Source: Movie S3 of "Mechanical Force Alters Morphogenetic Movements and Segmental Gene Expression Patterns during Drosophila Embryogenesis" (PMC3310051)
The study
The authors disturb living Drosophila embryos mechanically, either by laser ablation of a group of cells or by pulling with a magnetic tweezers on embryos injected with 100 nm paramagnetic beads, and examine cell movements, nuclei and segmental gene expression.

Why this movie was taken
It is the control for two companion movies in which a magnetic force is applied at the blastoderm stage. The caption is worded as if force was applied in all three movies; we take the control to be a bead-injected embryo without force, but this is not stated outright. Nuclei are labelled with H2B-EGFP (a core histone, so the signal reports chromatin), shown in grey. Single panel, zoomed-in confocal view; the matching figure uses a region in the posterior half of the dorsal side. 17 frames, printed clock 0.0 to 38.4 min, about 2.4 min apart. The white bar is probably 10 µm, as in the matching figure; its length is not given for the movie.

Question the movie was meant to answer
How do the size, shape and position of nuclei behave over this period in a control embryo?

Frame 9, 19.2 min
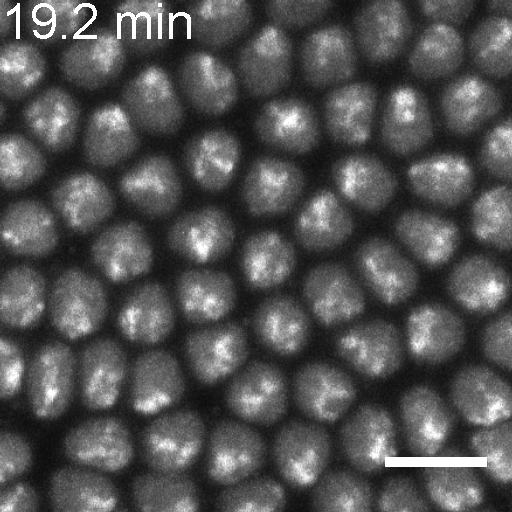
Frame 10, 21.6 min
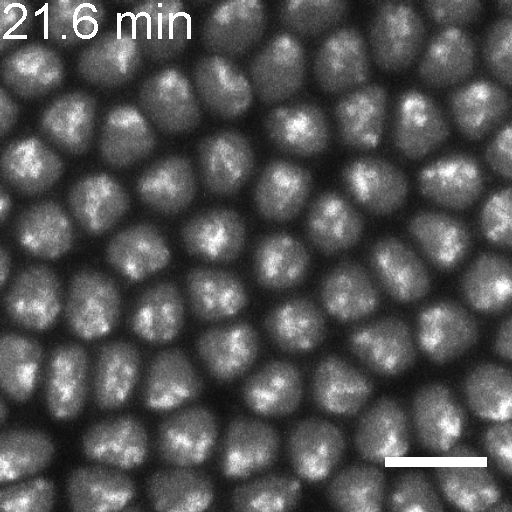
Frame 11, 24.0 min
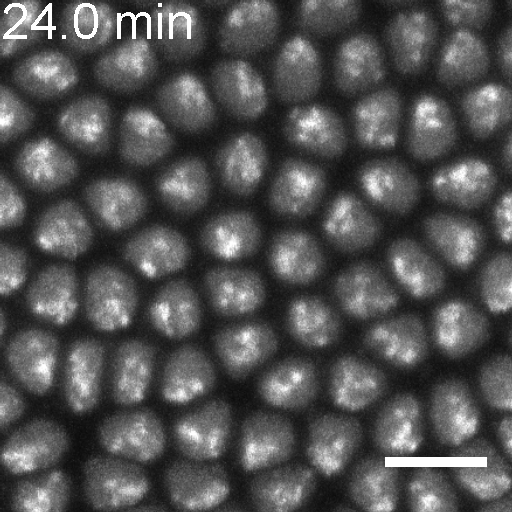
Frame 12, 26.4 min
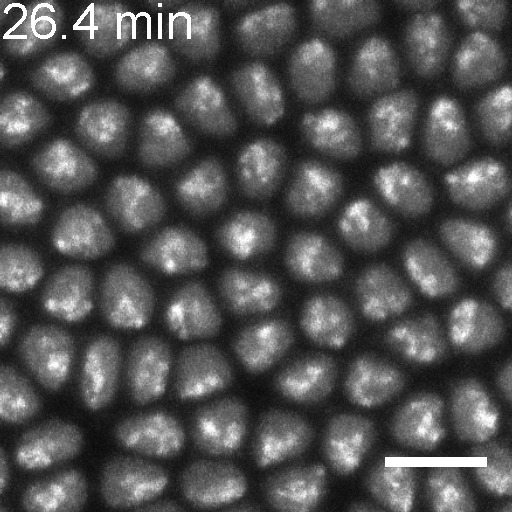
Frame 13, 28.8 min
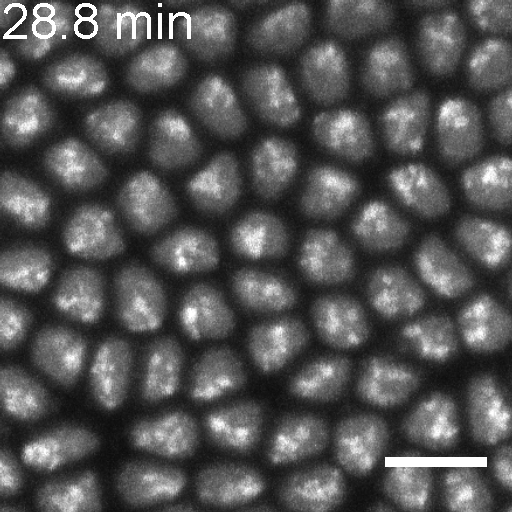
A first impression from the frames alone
Nuclear elongation is orthogonal between adjacent rows and differs between flanks. Frames: nuclei in the outer rows beyond the pair become long along the flow, clearest from about 24 min to the end. The pair in the very next row is long across the flow, and many nuclei in the opposite flank are also long across it, clearest at 19-29 min. Inference: oblique sectioning of nuclei tilted by embryo curvature should lengthen profiles in the outward direction on both flanks. That fits the opposite flank but not the outer rows near the pair. Those rows also tended to converge more, so anisotropic tissue stress, or row-specific cytoskeleton, is a candidate. This spatial order goes beyond the uncoordinated deformation described in the notes.

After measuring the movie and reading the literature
Nuclei at one edge lengthen along flow
In one control fly embryo, all seven measurable nuclei at one edge of the view became long in the direction of tissue flow after about 29 minutes, while a squeezed pair beside them was long across it; both probably reflect the shape of the space each nucleus has, but this could be tested in only four of the seven.

What cannot be tested comes first. There are no membrane outlines, no z-stacks and no force or myosin signal, so any cause remains a guess. The greater-convergence idea was tested and not supported: strain intervals overlap between bands.

The first reader described nuclei in outer rows long along the flow, beside a pair long across it, with the opposite flank also long across. I fitted ellipses to all nuclei and tracked them. The outer nuclei show no such preference until frame 12. From 28.8 min to the end, 7 of 7 are long along the flow, and image edge or contour choice does not explain it. The pair is strongly crossed, but its row is mixed, 4 of 9 across. So two local patches differ; adjacent rows as such do not. On the opposite flank 10 of 11 nuclei are long across in frames 6-8, but only 9 of 16 at the end, and the difference from the field is not significant in the windows tested at 9-12 and 13-17.

The simplest guess is that nuclei follow the space they occupy. Voronoi cells drawn from centroids match nuclear elongation over the field, 0.69-0.86, and late in the pair's row in 8 of 9 nuclei. Only 4 outer nuclei could be tested; 3 agree. Evidence against: earlier the pair's row agrees in only 2 of 7 and 6 of 12, and the opposite flank is more elongated than its spaces. Strain does not predict the late changes. I therefore put this at about 60%.

Tilt probably contributes on the opposite flank, where bright chromatin is displaced outward along the long axis. In the outer rows, outward tilt would give the wrong direction. Yet late in the movie bright chromatin there lies along the flow, forward in two nuclei and mostly backward in five. That argues against one shared tilt but does not exclude individual tilts.

Movie S2 shows elongation along the axis rising posteriorly on both sides, as expected in early germband extension. It does not repeat the one-sided pattern.

Fig. 1B appears to print this movie, rotated, but the paper describes only circularity and heterogeneity. That germband nuclei deform with their cells is known, as is the posterior gradient of cell elongation. What is left is a small, post hoc, single-embryo instance of known behaviour.

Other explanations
1. Oblique sectioning of tilted nuclei. Tilt readout: displacement of the brightest chromatin from the nuclear centre (assumes bright chromatin is apical; unverified). OPPOSITE FLANK: FOR tilt - offset outward (dy -8.4 px, frames 6-8), long axis lies along it (Q along offset +0.13), and the spaces are not elongated. AGAINST as the whole story - the minor axis shrinks 51 to 42 px, major only 58 to 61 px, frames 1-12. About 55% that tilt contributes there. OUTER ROWS: AGAINST outward tilt - offset is +5.4 to +5.8 px outward in frames 6-12 with no outward elongation as a group mean, though 6 of 9 nuclei are slightly across at 9-12. FOR some tilt along the flow - at frames 13-17 bright chromatin lies along the long axis (Q along offset +0.47; median |dx| 8.4 px, |dy| 2.5 px). But its direction is mixed: tracks 82 and 83 forward, 98, 55, 53, 114 and (after frame 13) 51 backward, so no common tilt; long nuclei could show this simply by being long. Tilt as main cause: 15%, raised from my first estimate; not excluded without z.
2. Stronger convergence of the outer rows. Across-flow strain: frames 8-13 bottom -0.05, mid -0.08, top -0.06; frames 8-17 -0.08, -0.05, -0.05; intervals overlap. Test came out without support; 10%.
3. Row-specific cytoskeleton: not testable; the rows are mixed; under 5%.
4. Segmentation or image-edge artefact: checks argue against; 3%.
5. Flank asymmetry is chance or off-centre framing: 7 nuclei, one embryo, post hoc; about 50%.

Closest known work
Nearest: PMC11450824 (opened, passages), germband nuclei conform to cell shape, planar nuclear elongation rises during germband extension and needs actomyosin. Same: packed nuclei deform with their cells at this stage. Differs: germband, membrane and 3D data. Left as new: only the local map of direction (7 nuclei along, a pair across) in a dorsal field of one embryo.
PMC4636290 (opened, passages): AP cell elongation gradient rising to the posterior, ascribed to endoderm invagination. Same: the posterior rise as in Movie S2. Differs: cell apices, ventral views.
PMC11081494 (opened, passages): ectoderm deformed by a pull orthogonal to extension. Same: two crossed directions. Differs: cells, not adjacent rows.
PMC3310051 (opened): heterogeneous, region-specific shapes; no direction.

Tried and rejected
Edge selection: rejected. Contour choice: sizes change, signs hold. Greater convergence of outer rows: not shown. Local strain predicting late shape change: no. Gradient along x in this movie: none (p 0.24-0.98); along y only frames 13-17, p 0.019. Outward tilt for the outer rows: not supported, but along-flow tilt of mixed sign not excluded. S4 and S5 as controls: too short. Limits: painted tracks disturb S2 segmentation; some identities may switch.

